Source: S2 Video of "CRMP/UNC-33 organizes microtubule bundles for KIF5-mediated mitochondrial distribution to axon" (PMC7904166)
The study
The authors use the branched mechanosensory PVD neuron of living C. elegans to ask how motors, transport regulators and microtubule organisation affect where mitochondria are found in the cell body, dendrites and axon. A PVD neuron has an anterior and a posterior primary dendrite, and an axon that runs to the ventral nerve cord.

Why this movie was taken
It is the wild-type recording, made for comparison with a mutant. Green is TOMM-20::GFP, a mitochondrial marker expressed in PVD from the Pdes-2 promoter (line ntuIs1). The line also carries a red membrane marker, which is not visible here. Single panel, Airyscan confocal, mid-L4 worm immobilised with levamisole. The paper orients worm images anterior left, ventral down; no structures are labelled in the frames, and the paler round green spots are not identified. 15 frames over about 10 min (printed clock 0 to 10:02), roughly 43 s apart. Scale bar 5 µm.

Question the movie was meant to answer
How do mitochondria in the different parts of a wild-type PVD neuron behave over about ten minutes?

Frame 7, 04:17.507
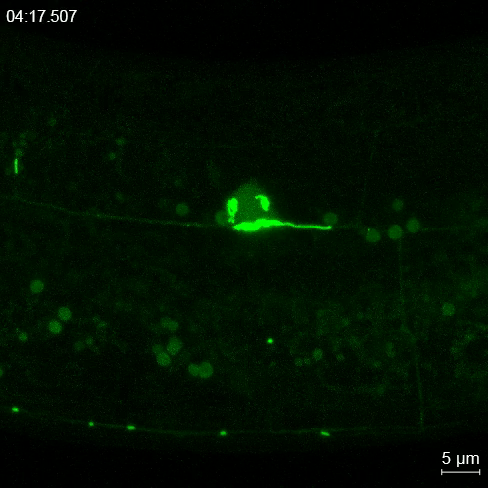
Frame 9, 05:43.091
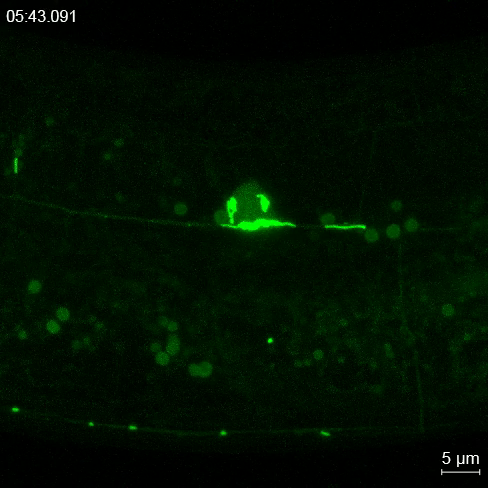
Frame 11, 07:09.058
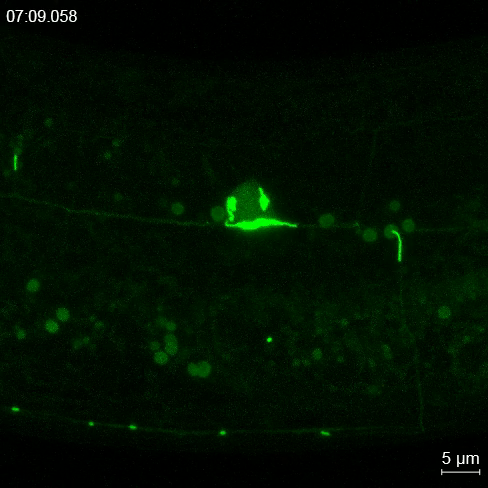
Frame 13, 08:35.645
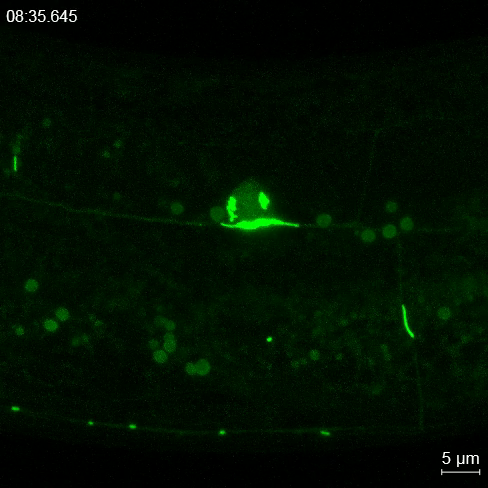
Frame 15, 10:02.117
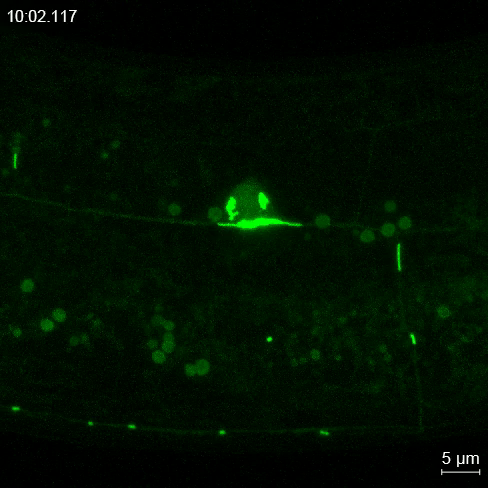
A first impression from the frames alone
One exported mitochondrion divides and its two pieces go opposite ways. Seen: the rod looks continuous at 7:52 and 8:35. At 9:19 a piece just over 1 µm long lies where the tip had stalled, and the longer piece has pulled back about 3 µm. By 10:02 the long piece is another ~5 µm back toward the dendrite, and the short piece has crept slightly ventrally. Known: the PVD axon is mainly plus-end-out, and DRP-1 drives mitochondrial fission. Inference: division may settle a tug of war, leaving a distal daughter with outward motors or a dock and a proximal daughter with dynein. It could be a way to deliver small resident mitochondria and recycle the rest. The background does not predict an unequal split with reversal, but this is a single event.

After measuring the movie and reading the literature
Mitochondrion splits in axon; larger part turns back
In one neuron of one living worm, a rod-shaped mitochondrion that had just travelled from the cell body into the axon stopped and came apart into two unequal pieces: the small front piece stayed nearly still, while the larger rear piece, about two-thirds of the signal, travelled back toward the cell body.

The split is seen once, in 1 rod in 1 worm, and its cause is untested: no second marker, mutant or faster imaging exists here.

A PVD neuron supplies its axon with mitochondria drawn from the cell body. A rod detaches from the soma between frames 8 and 9, passes along the posterior dendrite and turns down the axonal commissure. It reaches 0.23 µm/s, then halts with its tip at a visible bend.

The observation holds. At 8:35 the rod has no gap where it will part. The same test finds the gap in the unc-33 movie, and simulated joins show it would catch gaps of 0.1 µm or overlaps of 0.15 µm. At 9:19 two bodies are present, 4.05 and 1.22 µm, with 26.8k signal against 25.9k before. The front piece holds about a third. The rear piece goes back 2.9 µm and then 5.1 µm, while the front piece creeps 0.66 µm forward. Seven other neurite mitochondria never step more than 0.32 µm, and none splits. 'One stays, one returns' is the fair wording.

Fission of one mitochondrion is the best account, about 80%. Three measurements count against it: the daughters' lengths add to more than the stalled parent, two exactly abutting bodies would look the same, and the front segment was brighter in frames 9 and 10, though not in 11 to 13.

The mechanism is weaker. Axonal microtubules are plus-end-out and dynein mutants hold more axonal mitochondria, so dynein could carry the returning piece. RIC-7 and kinesin-1 at the leading tip could stay with the front piece. Both are inference. The rod was shorter, not stretched, before it split, which does not favour a simple tug of war, and 43 s frames cannot order split and reversal. Delivery of a resident is untested; the piece is larger than nearby residents.

The full event repeats in 0 of 2 other movies, neither a fair test. A simpler split appears beside the soma in unc-33.

Fig 6C follows this mitochondrion but ends as it enters the commissure. The text mentions fission in the cell body and two-way movement in dendrites, not this event. The nearest paper describes extension, fission and transport from the PVD soma. What is left as new is one later division inside the axon with the larger part returning: a new case of a known kind, and a caution that axon entry need not mean delivery.

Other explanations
1) Two mitochondria abutting end-to-end from the start: about 15%. For: brighter front segment in f9-f10; daughter lengths sum to 5.27 µm against 4.37 for the parent; exact abutment is invisible to the test. Against: no gap or overlap in f12-f13; bright front not seen in f11-f13; parent was 5.4 µm long in transit, so compression when stalled also explains the lengths.
2) Still joined by a thin or sub-resolution tether: about 4%. Against: background between pieces, gap over 8 µm by f15.
3) Another organelle arriving: under 2%. Against: signal conserved, nothing approaches.
4) Drift, focus or edited frames: under 1%.
5) Mechanical snag at the bend as the cause of the break (compatible with fission): about 30%. For: tip stalled at the bend. Against: short piece later creeps past it. Not tested.
6) Levamisole or imaging stress contributing: about 10%, not testable here. Against: 0 of 7 other neurite mitochondria split. For: levamisole raised the proportion of moving mitochondria in touch neurons.

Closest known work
NEAREST: PMC7782850 (passages opened). Same neuron and TOMM-20 marker: soma tubule extends, distal segment breaks off by fission and is transported; dendritic mitochondria move both ways. Left as new: a second division after entry to the axon commissure, with the larger part returning.
PMC8260276 (passages opened): worm touch neurons; moving mitochondria split at resident ones, leaving part of their signal. Differs: a resident is involved; reversal of the remainder not described in passages read.
PMC4705540 (passages opened): fly axons, 35 fusion/fission events, 27 between moving and stationary mitochondria. Daughter size against direction not given in passages read.
PMC10369933 (passages opened): in worm neurons RIC-7 and kinesin-1 act at the leading end; 8 of 8 mitochondria entering axons had RIC-7 at the tip. Possible mechanism, not shown here.
PMC6258764 (passages opened): MFF fission at entry and along mammalian axons keeps mitochondria about 1 µm.
PMC10998583 (passages opened): kinesin pulling drives DRP1-dependent fission through a thin tubule in cultured cells; no tubule seen here.
PMC5997755 (opened by keyword, no fission passage).

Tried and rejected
Rejected: drift, duplicates, saturation; arrival of a second organelle (signal conserved). Visible gap of 0.1 µm or more, or overlap of 0.15 µm or more, in the parent: not found, with a positive control in S3 f4 and simulated joins. Not rejected: exact abutment of two bodies, and a distinct front segment in f9-f10. Pre-split stretching or thinning: not seen, which counts against a simple pulling-apart model. Retraction before the split: f12-f13 shift only 0.16 µm, unresolved within 43 s. Corrected from my first version: the large piece is about two-thirds of the signal, not seventy per cent; bounds on S3 loosened because its rod may be two touching bodies. Searches for daughters leaving in opposite directions found no direct match in titles or abstracts; videos of other papers were not checked.

